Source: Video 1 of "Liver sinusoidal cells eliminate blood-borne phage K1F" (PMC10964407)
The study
The authors inject the small, icosahedral T7-like phage K1Fgfp into mice and follow its fate in blood, organs and liver cell types. They also challenge cultured primary mouse and human liver sinusoidal cells with the phage.

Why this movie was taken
It is the live imaging of mouse liver sinusoidal endothelial cells (LSECs) with phage. Primary CD146+ LSECs from C57BL/6JRj mice were cultured overnight, given Alexa Fluor 647-labelled formaldehyde-treated serum albumin (FSA, red; a scavenger receptor ligand marking the endocytic compartment) for 15 min, then medium alone for 30 min. Alexa Fluor 488-labelled phage (green; 2x10^9 PFU) was then added and left in the medium. Grey appears to be a transmitted-light image. Single panel, confocal microscope, 40x water lens, 37 °C. Seven frames, 15 min apart, about 90 min in all; no clock is printed, and the exact delay between phage addition and the first frame is unclear. Scale bar 20 µm.

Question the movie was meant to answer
Does phage signal become associated with the LSECs, when and where, and how does its position relate to the FSA-labelled compartment over time?

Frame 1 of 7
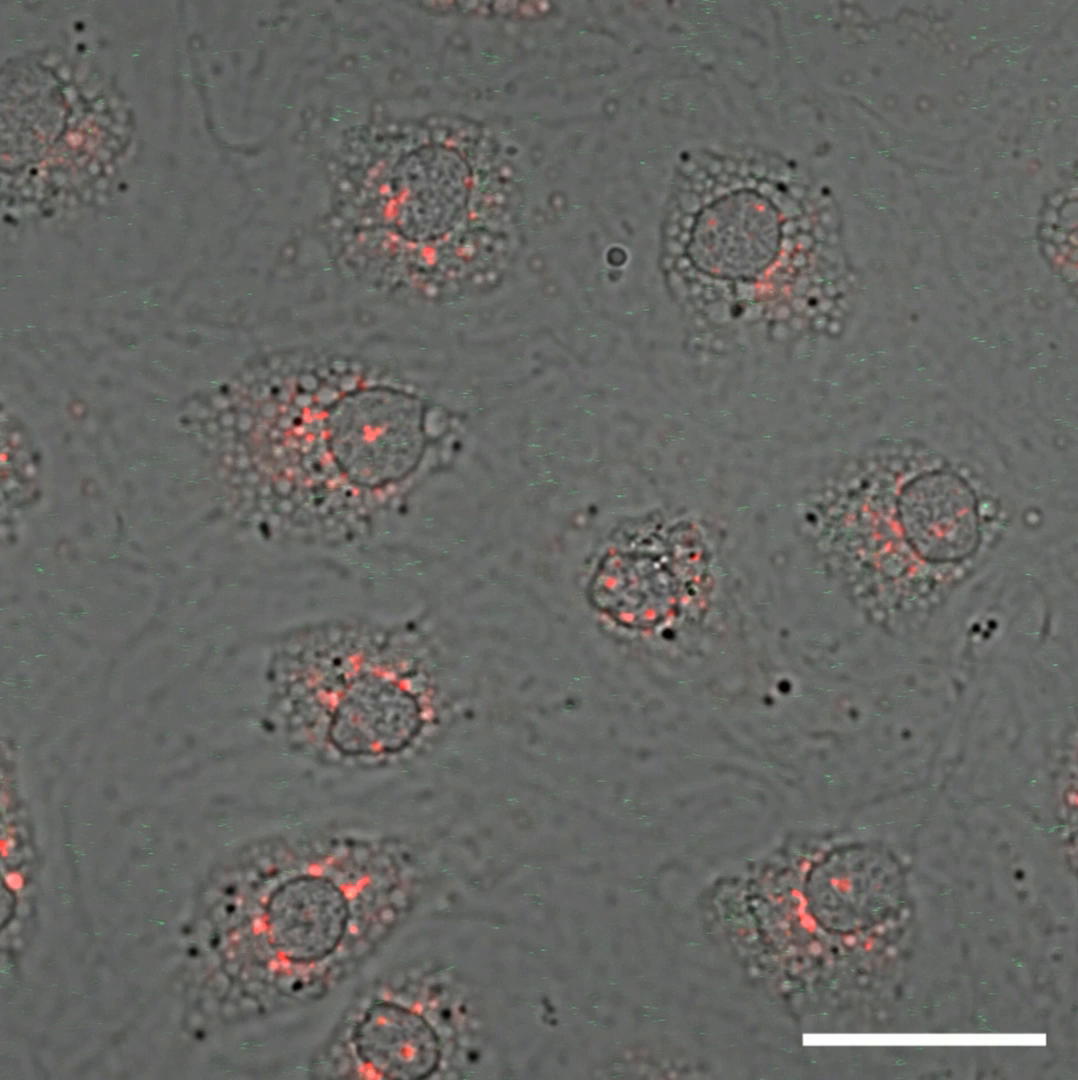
These primary liver sinusoidal endothelial cells are scavengers. In the liver they line the sinusoids as thin, fenestrated sheets and clear soluble waste and virus-sized particles from blood. Their stabilin receptors capture FSA, and clathrin-coated pits carry it into early endosomes and then, over tens of minutes, toward late endosomes and lysosomes. Cultured rat cells take up the larger phage T4 and degrade it (PMC6972739); the experiment asks whether mouse cells also capture K1F, a phage about 60 nm across with no known mammalian host, and whether it enters the FSA route.

The FSA pulse has already been internalised: nearly every cell holds bright FSA in discrete vesicles, many clustered against the nucleus, with fainter ones further out. Spots over the nucleus probably lie above or below it. After only a 30-minute chase some FSA may still be in earlier endosomes, and FSA alone cannot tell late endosomes from lysosomes. Many of the pale, rounded vesicles packed around the nuclei lack obvious FSA, so only part of the visible vesicle population carries it. The cells' peripheral cytoplasm is so thin that its edges are hard to trace.

Phage signal is not yet concentrated on the cells. It appears as faint, short streaks across cells and the spaces between them, consistent with particles drifting through the scanned plane, although detector noise could contribute. The exception is one compact spot on a pale vesicle beside the middle-right cell's nucleus, either early capture or autofluorescence. Otherwise this is effectively the pre-uptake baseline.

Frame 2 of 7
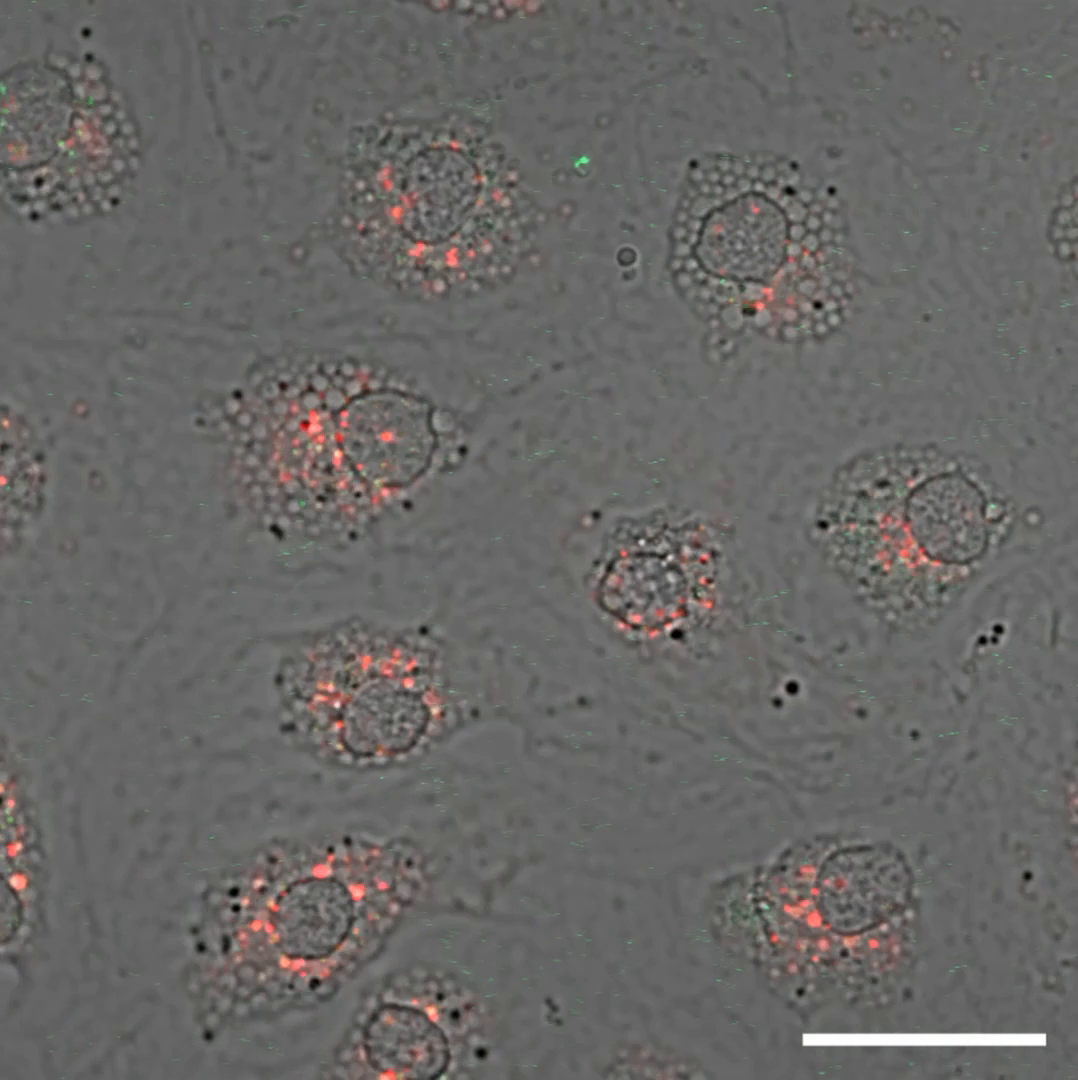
The endothelial cells have begun to collect phage. Within about 15 minutes, small, compact phage spots have appeared in the vesicle-rich cytoplasm of several cells, clearest in the cell at the upper left edge and the large cell left of centre. Almost none were there at baseline, which argues against fixed autofluorescence. Over the same interval the faint streaks between the cells have fallen to about a quarter of their number, as if fewer phages now drift through this plane, whether by settling, mixing or capture; a changed detector background would look similar.

About two thirds of the phage spots already coincide with FSA signal, against roughly a quarter expected by chance, while others sit apart. That would fit rapid endocytosis, with much of the phage reaching compartments that also hold FSA and the rest in separate carriers or on the membrane. With so short an FSA chase, some shared compartments may still be early ones. One optical plane cannot exclude surface-bound particles, and overlap does not identify the receptor.

One bright phage clump lies outside the vesicle-rich cell bodies, probably an aggregate stuck to thin cytoplasm or the dish. FSA remains vesicular and mostly perinuclear; its spots have rearranged, through vesicle traffic or a slight focus change.

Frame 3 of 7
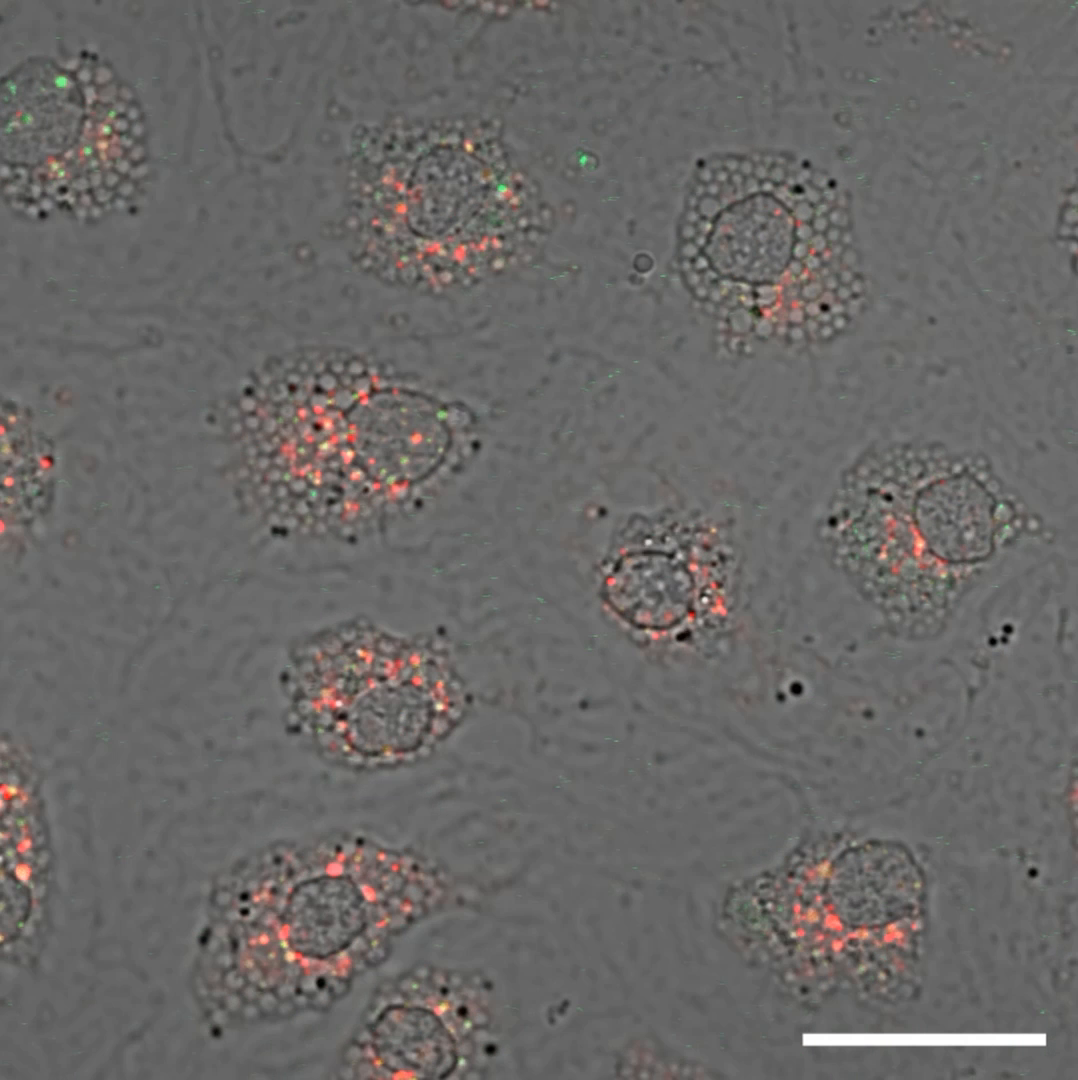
The endothelial cells continue to gather phage, and spot numbers roughly double over this interval. By about 30 minutes after the first frame, mixed phage-FSA spots are clearer beside the nuclei of several cells, including the large cell left of centre and the cell below it. Their number has doubled along with the total, so the share of phage spots on FSA stays near two thirds, well above the quarter or so expected by chance. This fits steady delivery of new phage into, or fusion with, endosomes that already hold FSA; it does not show a growing fraction of phage catching up. Tightly packed neighbouring vesicles could also blur together.

Uptake and overlap are uneven. The upper-left cell holds several bright phage spots, most without obvious FSA and some over the nucleus, probably in cytoplasm above or below it. The vacuole-rich cell at upper right has only small, dim spots, and the compact cell near the centre has almost none despite plentiful FSA. Brighter spots could mean several phages pooled in one endosome, or captured aggregates.

The clump outside the cell bodies has stayed put relative to the cells, supporting attachment rather than free drift. FSA remains vesicular and perinuclear.

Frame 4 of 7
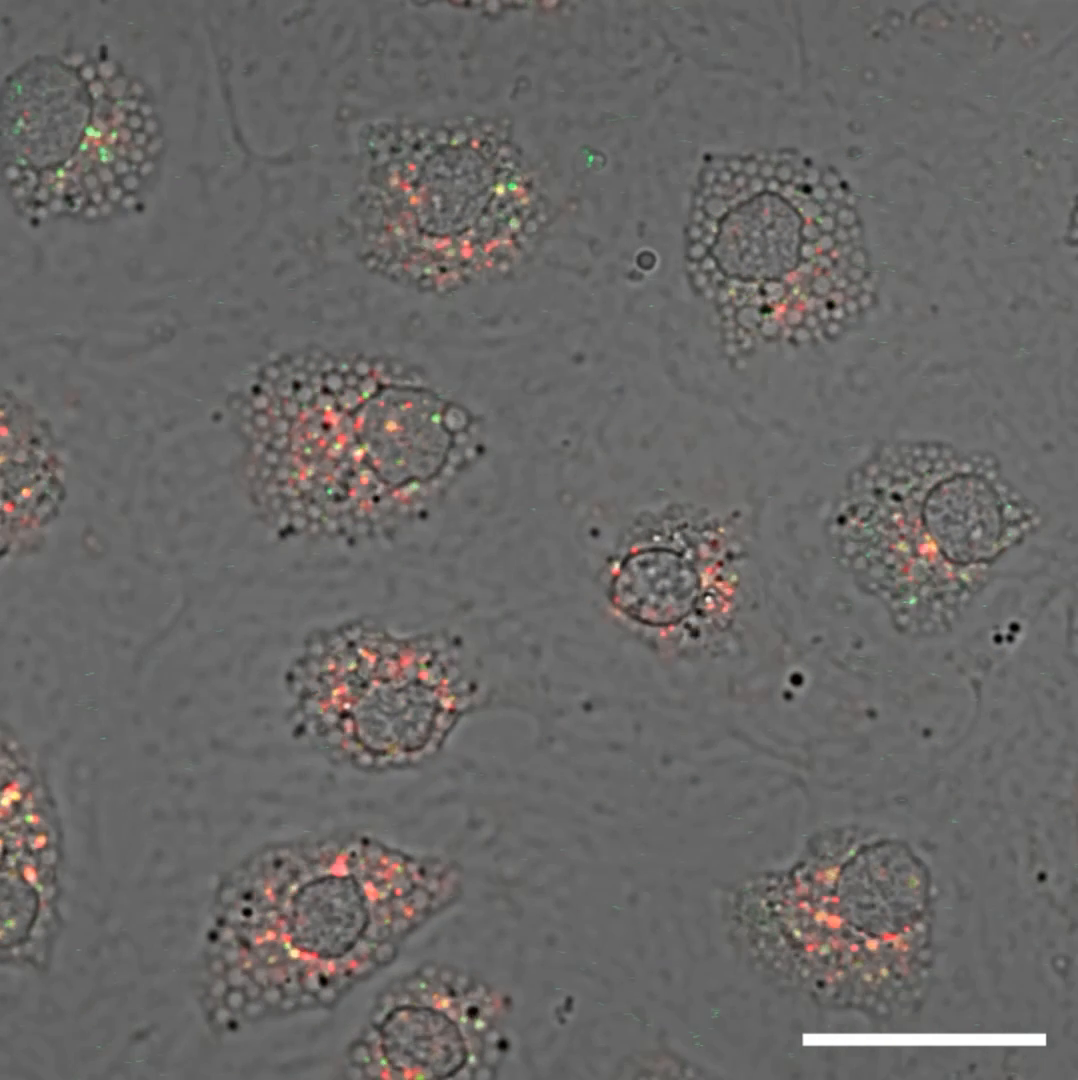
The endothelial cells are still taking in phage, more by brightening existing spots than by adding new ones, as expected if endosomes receive repeated deliveries. About 45 minutes after the first frame, the clearest gain in mixed phage-FSA spots is in the spindle-shaped cell at the lower left, where their number roughly doubles and nearly all phage lies on FSA. The elongated cell cut by the lower left edge also holds more, although the field's slow shift is bringing more of that cell into view. The share of phage spots on FSA across the field stays near two thirds to 70%.

In the upper-left cell, phage now sits beside the nucleus next to FSA that is dim and diffuse, but coincides with it no more than chance would give. The bright spot previously at the nuclear edge is gone from view, either transported or out of the plane.

The middle-right cell shows both fates: mixed spots have formed in its perinuclear FSA cluster, while other phage spots have become clearer in cytoplasm away from it, probably in younger endosomes or still at the surface. With phage left in the medium, continuous entry could keep supplying such spots.

The vacuole-rich upper-right cell still holds only dim spots. FSA remains vesicular, with no sign of cargo spilling into the cytosol.

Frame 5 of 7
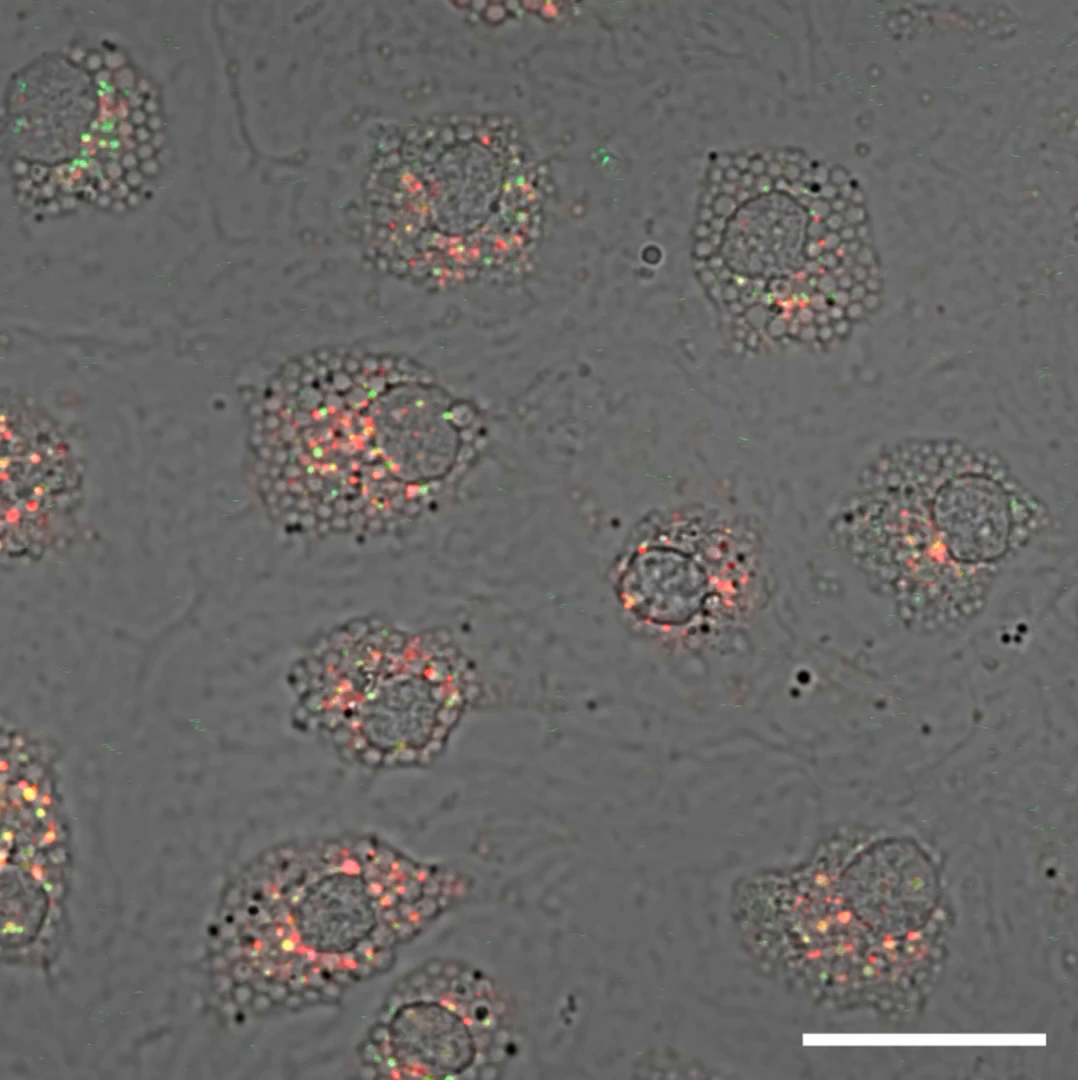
The endothelial cells keep accumulating phage, and phage now makes up a larger share of the signal in many FSA-positive compartments. About an hour after the first frame, the elongated cell at the lower left edge holds rounded, strongly mixed spots where FSA dominated before. Part of its gain comes from more of the cell entering view, but the portion visible throughout gains phage too. This fits repeated delivery of new phage to endosomes whose FSA load was fixed by the earlier pulse, although FSA degradation or bleaching could also shift the balance.

The large cell left of centre has gained bright phage spots among its FSA vesicles, some mixed and some still separate, so arrival near the nucleus does not require complete merging. The upper-left cell has built up a dense phage band beside its nucleus, still largely distinct from FSA. The vacuole-rich upper-right cell nearly doubles its phage signal, with spots and mixed spots now bright along its nucleus, suggesting later or slower uptake rather than none.

The middle-right cell gains little overall. Its clearest outlying phage spot has dimmed, through transport, detachment or a focus change, while phage at the opposite nuclear pole has brightened and the mixed perinuclear spots persist.

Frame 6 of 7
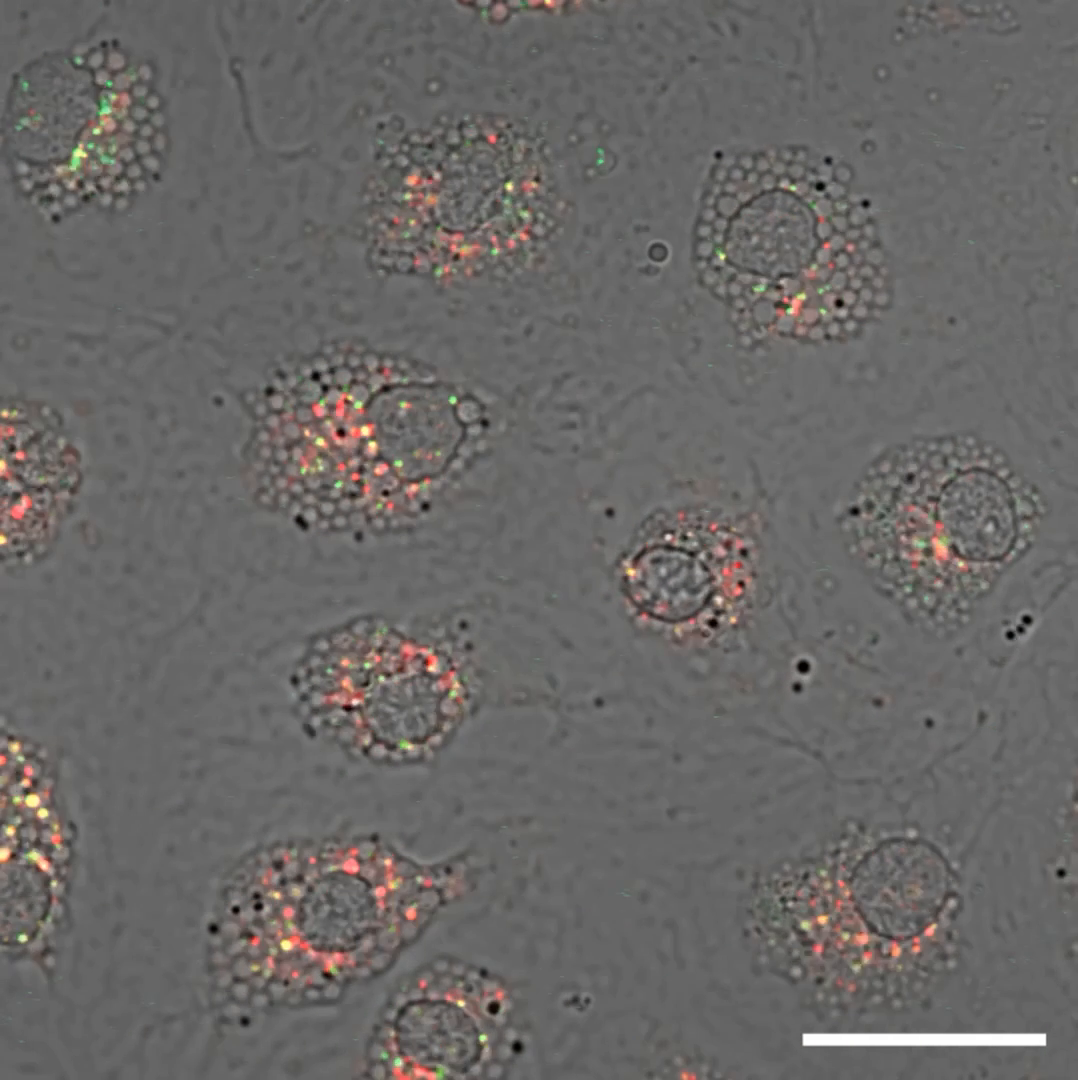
The endothelial cells largely hold their phage load over this interval instead of adding to it. At about 75 minutes after the first frame, phage signal in the large cell left of centre, the upper-right cell and the spindle-shaped cell at the lower left is nearly unchanged. Entry may now be balanced by loss, transport out of the plane or fading of the label, or fewer phages may be reaching the cells. About two thirds of phage spots still lie on FSA, so there is no general shift of separate phage into FSA-positive compartments.

The upper-left cell is the local exception: the lower end of the phage band beside its nucleus now includes strongly mixed spots, while phage-only spots persist higher up. Its overlap with FSA has been low and variable, so this may be fusion, brief contact, or vesicles stacked in depth.

The elongated cell at the lower left edge keeps its large mixed spots, with little net gain in the part visible before. Separate phage and FSA spots remain in this cell and in the large cell left of centre, so convergence is partial and differs between cells. The cells keep their shape and vesicle-filled cytoplasm, with no visible sign of injury.

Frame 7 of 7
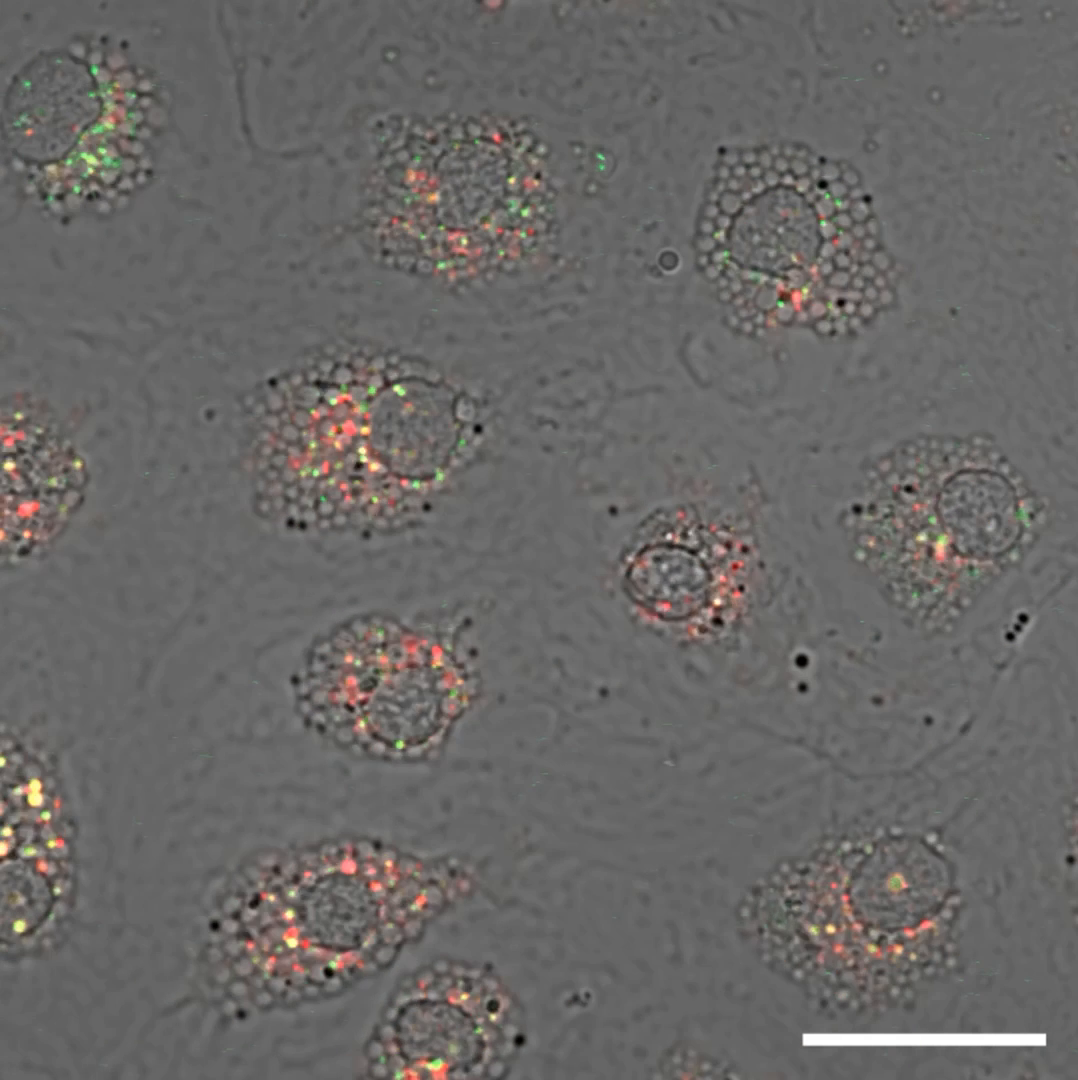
The endothelial cells end the movie with phage in both FSA-positive and FSA-poor spots, and several have resumed accumulating it by about 90 minutes. The upper-left cell gains most, its phage signal rising by about 40% as numerous spots spread through the cytoplasm beside its nucleus. Only about a third lie on its dim FSA, with a few mixed spots still among them. The large cell left of centre gains mixed and phage-rich spots along its nuclear edge. The vacuole-rich upper-right cell changes little.

Mixing is strongest in the elongated cell at the lower left edge, where large mixed spots about a micrometre across now include a touching pair, which may be fusing or only side by side. In the lower-right cell, a phage spot over the nucleus is ringed by FSA, about 1.3 µm across. This looks like phage in the lumen of a vesicle with FSA at its margin, and is the best hint in the movie that some phage is internal, though one plane cannot prove it.

The cells remain intact. The movie supports progressive, uneven phage association and probable uptake into part of the FSA pathway, but it does not show the receptor, lysosomal degradation or whether the phage stay infectious.

